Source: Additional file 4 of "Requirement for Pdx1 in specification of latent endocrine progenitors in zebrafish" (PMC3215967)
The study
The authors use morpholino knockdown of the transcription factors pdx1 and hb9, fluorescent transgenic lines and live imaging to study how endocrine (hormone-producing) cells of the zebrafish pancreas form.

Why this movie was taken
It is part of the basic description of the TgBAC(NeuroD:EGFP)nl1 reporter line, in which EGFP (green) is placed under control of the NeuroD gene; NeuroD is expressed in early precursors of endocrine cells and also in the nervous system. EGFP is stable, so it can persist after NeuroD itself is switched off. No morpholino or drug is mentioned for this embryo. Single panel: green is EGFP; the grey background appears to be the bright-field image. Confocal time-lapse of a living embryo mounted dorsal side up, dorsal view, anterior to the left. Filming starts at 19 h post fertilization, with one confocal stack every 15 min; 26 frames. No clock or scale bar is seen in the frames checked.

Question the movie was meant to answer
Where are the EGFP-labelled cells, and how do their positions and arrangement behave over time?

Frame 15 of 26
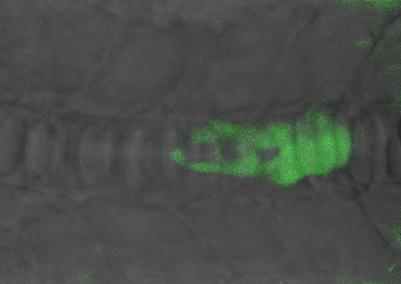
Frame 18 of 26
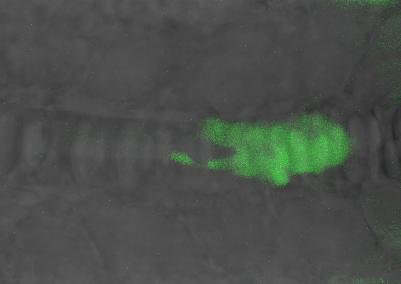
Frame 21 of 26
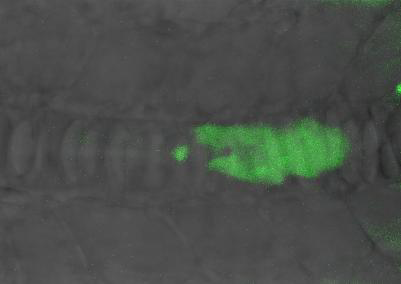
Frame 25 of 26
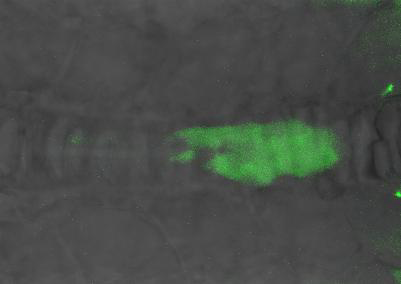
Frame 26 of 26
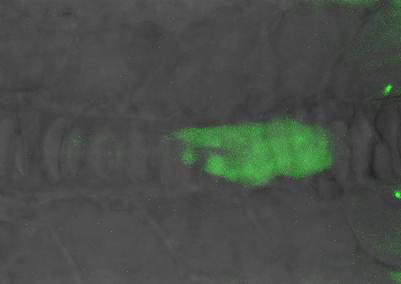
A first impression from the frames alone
Late left-right shear: the right arm lengthens toward the head while the left arm stays put, so the main mass elongates again after compacting. Seen: from about frame 19 the right row's tip moves steadily headward and tapers, while the left arm's tip stays almost still and rounds up. The rear edge also shifts headward, but by less than the right tip advances, so the main mass becomes slightly longer instead of continuing to shorten. Note 7 explained the right tip as keeping pace with the sliding notochord, but the left arm lies under the same notochord and does not follow it, so passive carriage does not explain both arms. Inference: the right arm may be more adherent to the notochord, actively extending toward the stragglers, or pulled by its link to them. It could also be an early side bias in the endoderm. From general knowledge, the zebrafish gut tube loses its midline symmetry from about this age and the islet ends up on the right, so an early asymmetry would matter. One embryo cannot show that the side is consistent.

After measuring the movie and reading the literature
Forming islet's left prong withdraws; right rides along
In this one zebrafish embryo the right front prong of the forming islet seems to grow toward the head, but measured against the neighbouring muscle blocks it hardly moves, and it is the left prong's tip that falls back toward the tail, the direction in which islet cells of this age are known to move.

Early endocrine cells of the zebrafish pancreas gather beneath the notochord into one islet by about 24 h. The first reader saw the front of this forming islet become lopsided late in the movie: the right prong lengthened headward, the left stayed put, and the mass grew longer again. This is one embryo and one episode, and no other movie of the paper covers the stage.

In the picture the reader is right. From frame 19 to 26 the right tip moves 24 px headward, the left 4 px and the rear edge 17 px, at several thresholds and with half-maximum edges.

But the trunk itself is moving. Over the same frames the somites near the tips move headward by 22.3 px (right) and 23.6 px (left), and the notochord by 23.7 px. Against its own side's somites the right tip ends between -4.5 and +0.3 px, while the left tip ends 15.5-17.5 px tailward; the notochord gives the same contrast. The left moved further tailward than the right in 5 of 7 intervals. So passive carriage, which the reader thought insufficient, covers nearly all of the right arm's advance, and the left tip is what departs from the axis. Trunk stretching by 1-5 px gives part of the re-elongation.

Some measurements limit this reading. The left arm's body does not withdraw (-0.4 px), so the effect is confined to its front. The right tip makes one real headward step of about 5 px between frames 24 and 25, which may be a brief protrusion. Tips are outlines in a projection; roll, depth changes and swaps of cell identity remain possible. The reference is somites and notochord, since unlabelled endoderm cannot be seen.

The cause is untested. A thin bridge from the left arm to a forward straggler breaks at frames 17-19 and the left tip then rounds up, so I infer retraction of one or a few front cells during ordinary compaction. The straggler also falls tailward against the axis. Over frames 10-18 both tips had moved tailward, by about 29 px (right) and 21 px (left, thresholds 20-25 only), so the right may simply have stopped first.

The source paper reports posterior migration and marks drifting fixed points beside stills of this embryo, but says nothing about sides. The nearest opened study shows bilateral rows migrating posteriorly relative to neighbours. What is left as new is a small difference in timing between sides in one embryo. The shear is real in the image; its assignment to right-arm extension is mainly a reference-frame error.

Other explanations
1. Active right-arm extension. For: taper and the 5.3 px step at 24-25. Against: net -4.5 to +0.3 px on its own-side reference over 7 intervals. About 0.1 for sustained extension; a brief late protrusion is quite possible.
2. Right arm pulled by its link to the straggler. For: link visible from about frame 22. Against: the lab-frame advance starts at frame 19, before the link is visible; straggler moves tailward against the axis. Not tested by cutting. About 0.05.
3. Right arm more adherent to the notochord. It co-moves, but both arm bodies and the rear do so too. Not distinguishable; about 0.1 as a contributor.
4. Early left-right programme. Untestable from one embryo; about 0.05.
5. Yaw: disfavoured, side flows differ by about 1 px and own-side references give the same result. Roll or depth change: cannot be excluded from a projection.
6. Brightening at the right tip: disfavoured, half-maximum edge also moves.
7. Notochord bands shading the green could bias pattern matching toward zero relative movement; the tip edges depend less on this.

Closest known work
Nearest: PMC1276788 (opened). insulin:GFP embryos, dorsal time-lapse: bilateral rows move posteriorly and medially and merge by 24 hpf; GFP cells move relative to labelled neighbours (trajectories n = 10). Same: tailward movement against surrounding tissue. Differs: no staggering between sides in the passages read; its movie was not viewed. Left as new: only that in one embryo the two front tips stop lagging the axis at different times.
PMC3215967 (source, opened): same embryo, posterior migration stated, no side comparison.
PMC2447199 (opened): pancreas on the right after 2 days; does not treat islet prongs at this stage.
PMC5818004 (abstract only): later larval islet-cell motility and protrusions.

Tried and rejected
Tip tracking at thresholds 15-55: at 30 and above the left tip is unreliable before frame 18 because the thin bridge makes it jump (e.g. -33 to -47 px at threshold 35), so early left figures come from thresholds 20-25 only. Arm-body matching kept as secondary because notochord bands shade the green; it did not show a left withdrawal. The red channel could not show the bright field beneath the cluster, because green noise leaks into it. Straggler movement after frame 24 is approximate because its measuring box may take in the right tip. All six searches gave no report of side-staggered early islet migration in the titles and openings shown.

